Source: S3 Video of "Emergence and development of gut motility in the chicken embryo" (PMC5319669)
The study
The authors dissect the gut from chicken embryos at successive days of incubation, film it by time-lapse, and describe whether and how each region moves. They also stain sections for smooth muscle and neurons, apply drugs, and grow guts in organ culture.

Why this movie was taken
It is the embryonic day 6 (E6) example in a descriptive series running from E5 to E9. It shows one untreated gut, freed of its mesentery and straightened. By the methods, E5-E6 guts were pinned to a Sylgard-coated chamber under a constant flow of carbogen-bubbled DMEM at 37.5°C, and warmed for 30 min before recording. Single greyscale panel, stereomicroscope (binocular) view with light passing through the tissue; no fluorescent marker. The paper's E6 figure names hindgut, ileum, umbilicus and jejunum, but the frames carry no labels, so which end is which is not marked. 4 s per frame, 328 frames, printed clock 00:00 to 21:48 min:sec. Scale bar 500 µm.

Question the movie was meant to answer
Does the gut wall move at E6, and if so in which regions, in what pattern, in which direction and how often?

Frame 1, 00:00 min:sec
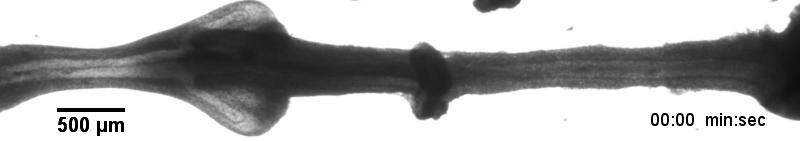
This is an embryonic gut tube, an epithelium wrapped in mesenchyme, whose outer part is becoming muscle. The paired lobes are almost certainly the caecal buds, which mark the midgut-hindgut boundary. Since caeca grow toward the ileum and the blunt ends of these face the dense collar, the hindgut probably lies on their tapered side. The ileum would then run from the buds to the collar, probably the yolk-stalk remnant at the umbilicus, with the jejunum beyond it.

In chick at about this age, circular smooth muscle is differentiating. Neural crest cells are still colonizing toward the hindgut, and mature pacemaker cells (ICC) are not yet established. Early contractions are therefore thought to be myogenic: calcium entry shortens circumferential muscle cells, and electrical coupling passes the excitation along, so a ring of constriction should travel down the tube. The movie tests whether each region does this, in which direction and how often.

For now the gut shows no clear constriction ring. The close-up shows the presumed ileum with nearly parallel walls, narrowing only slightly toward the collar, and the jejunum is similarly even. The slim hindgut near the buds could reflect anatomy or tone. One frame cannot separate a resting wall from a slow or shallow contraction, so this outline serves as the baseline.

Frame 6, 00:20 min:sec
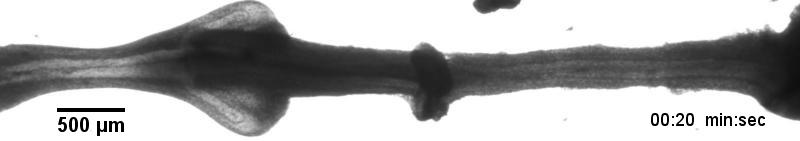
The gut wall is settling back from a small displacement, most likely the tail of a contraction that began before recording. The presumed ileum and the umbilical collar move sideways together by about 7-8 µm, mostly within the first 12 s, and then slow, while the collar also edges about 4 µm toward the jejunum. A movement that decelerates toward a resting position looks more like elastic recovery than the start of a contraction.

No ring of constriction indents the outline anywhere. The hindgut and caecal buds shift by less than about 2 µm. The slim stretch of hindgut beside the buds neither deepens nor moves, which favours fixed anatomy or steady tone over a passing contraction.

With no earlier frames, the cause of the displacement stays a guess. Drift in the flowing medium could also move the freely suspended ileum, although it would have to spare the caecal buds. Early myogenic waves are known to be slow and separated by pauses, so the circular muscle may now be between contractions, or contracting too weakly to change the outline.

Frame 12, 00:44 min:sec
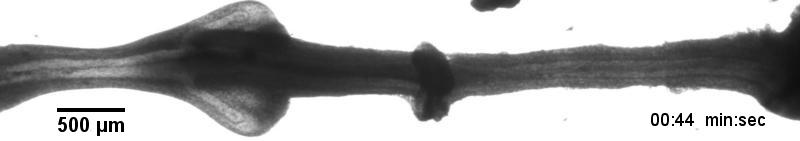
The jejunum contracts weakly, and the contraction travels. From about 00:36 the inner layers of its middle stretch draw toward each other by very roughly 10 µm, and this narrowing moves away from the umbilicus, reaching tissue nearer the dense far end some 8-12 s later. The outer outline hardly changes, so a forming ring of circular muscle probably lies inside the wall, cushioned by soft mesenchyme.

The far jejunum answers by swinging sideways. Both of its walls move together by about 8 µm by 00:44, and the swing is still growing. On its own such a joint shift could be passive bending, but here it follows the internal narrowing along the tube. A nearby contraction therefore explains it better than flow does.

The umbilical collar is carried about 8 µm further toward the jejunum. The hindgut and caecal buds stay still and the presumed ileum shows no new excursion, so this activity is confined to the jejunum. Calcium entry spreading between coupled muscle cells would produce a travelling narrowing like this, but nothing here reports calcium.

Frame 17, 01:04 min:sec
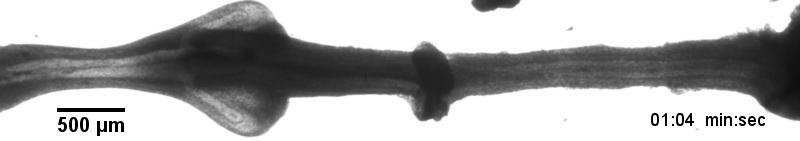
The jejunal contraction reaches its far end and fades, and then a second, much quicker event starts at the hindgut. The far jejunum's sideways swing peaks near 00:48 at about 13 µm and has mostly relaxed by 01:04. Both walls move together and the outer diameter hardly changes, so the tube bends as the contraction passes instead of being visibly pinched.

At 01:04 the caecal buds and ileum jerk toward the hindgut, moving about 10 µm within one 4 s frame. Until then the umbilical collar had still been creeping toward the jejunum; it now reverses with the buds. The far jejunum does not join in, so the gut is being pulled from its hindgut side and the chamber is not shifting.

A pull this abrupt probably reports contraction of the hindgut, whose circular muscle layer is known to form early, around E5.5-E6.5 [PMC12680748]. The hindgut itself has not visibly narrowed yet, so its role is still inferred from the direction of the pull.

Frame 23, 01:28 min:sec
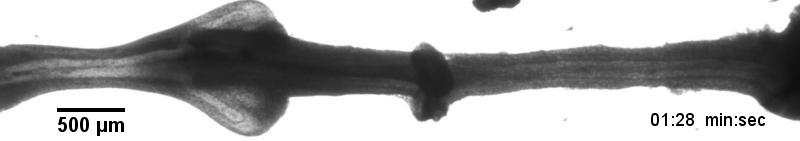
The hindgut contracts and tugs the rest of the gut toward it. By 01:08 the caecal buds and ileum have moved about 20 µm toward the hindgut and the umbilical collar about 14 µm, while the far jejunum barely follows. The hindgut between its far part and the buds shortens by about 16 µm, roughly 1%, and its slim neck narrows by about 2 µm. The slim neck is therefore mostly fixed anatomy with a slight active squeeze on top. A pull that weakens with distance from the hindgut points to tissue contraction more than to flow.

The tug is fast to start and slow to end. It is complete within about 8 s, and the buds have recovered more than half of it by 01:28. Rapid shortening with slower relaxation is what synchronous muscle firing in a soft, elastic tube would produce.

The shortening is a puzzle, because circular muscle should lengthen a tube when it squeezes, and longitudinal muscle is reported in chick intestine only around E12.5 [PMC12680748]. Perhaps the immature cells are not yet strictly circumferential. By 01:28 the ileum is also beginning to move sideways, so excitation may be entering it.

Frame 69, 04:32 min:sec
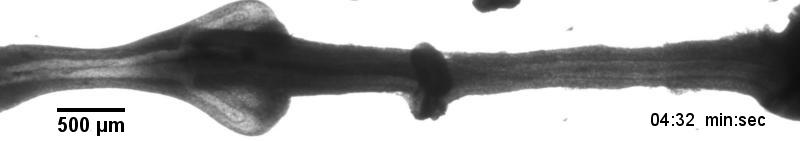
The gut now cycles: hindgut tug, then a sway in the presumed ileum, then a narrowing in the jejunum. Ileal pulses peak near 01:48, 03:00 and 04:24. In each, both walls beside the collar move together by about 15-20 µm while the outline does not narrow. The movement appears first beside the caecal buds and reaches the collar 9-15 s later, so it travels toward the umbilicus.

Hindgut tugs come at 02:12 and 03:36, each again drawing the buds about 22 µm, and the pulses follow the tugs by about 45-50 s. The jejunal inner layers then converge near 02:32 and 04:04, moving away from the umbilicus. From the near to the middle jejunum the narrowing usually takes about 36 s, or roughly 35 µm/s. That is close to the 30 µm/s reported for chick gut at E8-E12 [PMC9465477].

One excitation crossing hindgut, ileum and jejunum in turn would explain this order. The dense caecal region hides the crossing, so separate but coupled rhythms remain possible. At 04:32 the ileum is only partly back, caught just after a pulse.

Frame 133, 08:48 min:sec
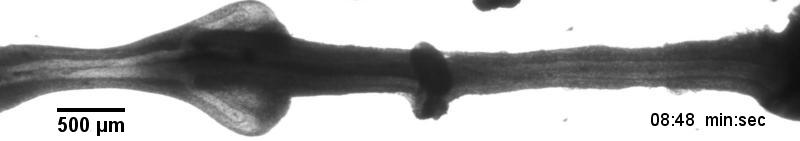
Contractions keep running through the gut in the same order. The hindgut tugs at 04:56, 06:12 and 07:36, the presumed ileum sways near 05:48, 07:12 and 08:28, and the jejunal inner layers converge near 05:28, 06:52 and 08:20. Each tug draws the caecal buds about 23 µm toward the hindgut and the collar 10-14 µm with them. The slip of the collar around 07:40 is therefore part of a pull on the whole caecal side.

The ileal sway is about 10-15 µm and again passes from the buds to the collar, taking about 14-22 s. As it passes, the stretch between buds and collar shortens by about 17 µm, a little over 1%. Drifting medium would not shorten a segment in step with a travelling sway, so active tissue is the better explanation, although the fibres responsible are unknown.

Every ileal pulse here follows a tug by about 50-60 s, which supports one excitation spreading from hindgut to jejunum. At 08:48 the sway is crossing the umbilical collar while the ileum beside the buds is already recovering.

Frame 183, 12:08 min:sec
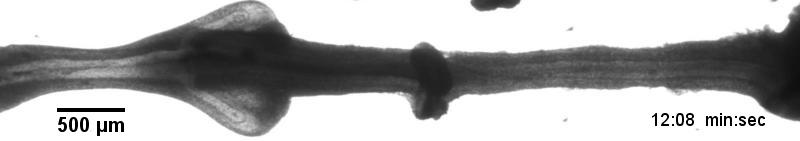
The rhythm slows a little but keeps its sequence. After a pause of almost two minutes the hindgut tugs again at 09:32, then at 11:04. The presumed ileum sways near 10:16 and 11:56, and the jejunal inner layers converge near 09:36 and 11:20. Each jejunal narrowing comes about 65 s after the ileal pulse before it, as expected for a wave travelling toward the far jejunum at roughly 30-35 µm/s.

The pulse at 11:56 differs. It displaces both ileal walls by about 21 µm, and it starts almost together in the ileum and at the collar, within about 7 s, with the near jejunum joining at once. Such a broad, strong response could come from excitation starting within the ileum, or from more muscle firing in unison. The outline still does not narrow, so the circular muscle bends and shortens this soft tube more than it pinches it.

The diameters of hindgut, ileum and jejunum return to within a few micrometres between events, so the muscle relaxes fully and resting tone has not visibly changed.

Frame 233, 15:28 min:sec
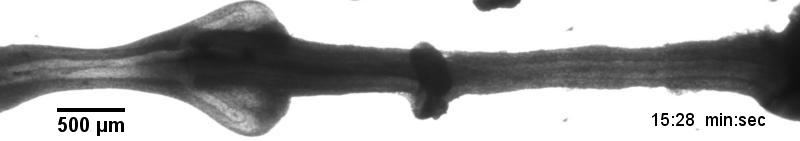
The sequence repeats twice more, so this is a sustained rhythm linking the regions. The hindgut tugs at 12:36 and 14:24, the presumed ileum sways near 13:28 and 15:10, and the jejunal inner layers converge near 12:56 and 14:28. Each ileal pulse follows its tug by about 50 s, and each jejunal narrowing follows the previous ileal pulse by about a minute. Tugs and pulses are now about 90-110 s apart.

The ileal sways are large, about 19 µm, and the stretch between buds and collar shortens by about 20-24 µm, or 1.5%, as each one passes. The outline does not narrow by comparison; if anything the ileum widens by about 2-3 µm. That would suit a segment that shortens along its length with nearly constant volume.

Flow in the chamber cannot easily produce a disturbance that starts beside the buds, crosses the collar and then narrows the jejunum tens of seconds later. At 15:28 the ileum is returning while the tissue around the umbilical collar is still displaced, showing a wave caught in passing.

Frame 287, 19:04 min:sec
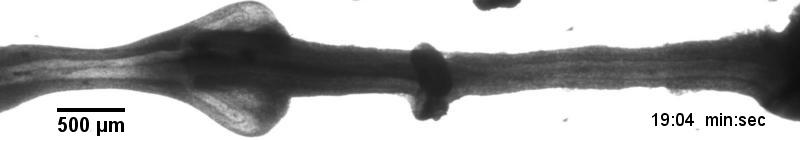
The gut continues its regular contractions, still led by the hindgut. Tugs at 16:04 and 17:56 each draw the caecal buds about 20-22 µm, and ileal pulses follow near 16:50 and 18:38. The jejunal inner layers converge near 16:12 and 17:48, each about a minute after an earlier ileal pulse. The interval between successive pulses is now about 100-110 s, longer than the 75-85 s in the first eight minutes.

The lag from tug to ileal pulse remains about 45 s, so the conduction time is steady although the rhythm is slower. This suggests that whatever starts each event fires less often, while spread between coupled muscle cells is not clearly impaired. Falling excitability at the source or longer recovery after each contraction could do this, but neither is measured.

The ileal sway, about 17-18 µm, still runs from the buds to the collar. By 19:04 it has crossed the collar and the ileum has returned. Outlines in the hindgut, ileum and jejunum are back near rest, so relaxation between events is complete.

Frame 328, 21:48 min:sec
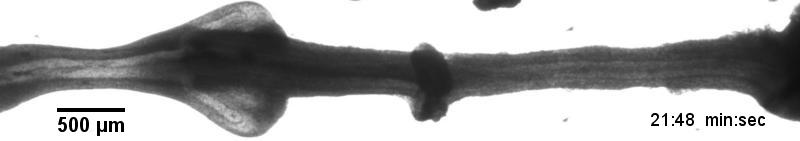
The chain of contractions breaks once and then restarts from another place. The hindgut tugs at 19:08, earlier than its recent rhythm, and draws the buds 22 µm as usual, but no ileal pulse follows. The jejunum still converges near 19:36, completing the wave that left the ileum before this tug. The excitation may have failed to cross the caecal region, or the ileum may not have been ready to fire.

The hindgut tugs again at 20:36. The next ileal pulse, near 21:02, comes only about 25 s later and starts at the umbilical side: the collar and near jejunum move first, and the ileum beside the buds follows a few seconds later. It is the largest sway, about 21 µm, and the jejunum converges again near 21:32. Excitation probably began near the umbilicus and spread both ways, as known for embryonic gut muscle, where a local depolarization sends waves in both directions [PMC9465477].

A new tug begins at 21:44 and is still pulling at the last frame. The gut is not fully at rest then: the ileum and buds are moving toward the hindgut.

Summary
At E6 this gut is already rhythmically active, and its regions fire in sequence. Each cycle opens with a quick tug from the hindgut that draws the caecal buds about 20-24 µm within 8 s and relaxes over half a minute or more. As it does so, the hindgut shortens by about 15 µm and its neck narrows by about 2 µm. About 45-60 s later the presumed ileum sways by 10-21 µm, starting beside the buds and usually reaching the umbilical collar 6-22 s later. The inner layers of the jejunum then draw together by very roughly 10 µm in a narrowing that travels away from the umbilicus at about 30-35 µm/s. There were 14 complete tugs and a fifteenth at the end, 13 ileal pulses, and 14 jejunal narrowings, the first already under way as recording began.

The events are probably myogenic: in chick the circular layer is forming by this age [PMC12680748], and crest cells have only reached the caeca [PMC10650322]. The movie itself reports neither calcium nor nerve activity.

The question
The wall does move at E6, in hindgut, ileum and jejunum; the caecal buds are only carried. The pattern is a slow travelling contraction that hardly indents the outline: the hindgut narrows slightly, the ileum sways and shortens, and the jejunum narrows internally. In the E7 gut of the same series, by contrast, travelling rings clearly narrow the outline. The usual direction here is from hindgut toward jejunum, if the anatomy is read correctly. It was reversed or nearly simultaneous in the ileum in two pulses, near 21:02 and 11:56. Tugs recur on average every 89 s (68-116 s) and ileal pulses every 96 s, about 0.6-0.7 per minute. Both this rate and the wave speed resemble values reported for later chick gut, 0.6 per minute at E8 and about 30 µm/s at E8-E12 [PMC9465477]. Whether one excitation crosses the dense caecal region, or separate coupled rhythms follow each other, remains open. Flow-driven rocking is unlikely, because the disturbance travels and segments change length.

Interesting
1. Hindgut and ileum uncouple once. The tug at 19:08 is not followed by an ileal pulse, and the next pulse starts at the umbilical side. This explains the long gap of nearly 145 s between ileal pulses. Transmission may be fragile at the caecal junction, where muscle is reported to appear late [PMC12680748]. I am fairly sure of the event and unsure of the cause. Cutting between hindgut and caeca, or calcium imaging across the junction, would show whether the ileum can keep time alone.

2. Segments shorten as they contract: the hindgut by about 1% and the ileum between buds and collar by about 1-2%. Pure circular squeezing should lengthen them, and longitudinal muscle is reported only near E12.5 [PMC12680748]. The first muscle cells may not yet be aligned around the tube, or the tube may bend out of the plane of view. The shortening is well supported; its cause is a guess. Fibre orientation in whole mounts and a side view of the gut would test it.

3. The rhythm slows. Tug intervals rise from 68-84 s to 92-116 s in the middle of the movie, while the lag to the ileum stays near 50 s. At the end they fall to 68-88 s, so steady run-down from cooling or lost oxygen is an incomplete explanation. Longer recordings at controlled temperature would separate drift from normal variability.

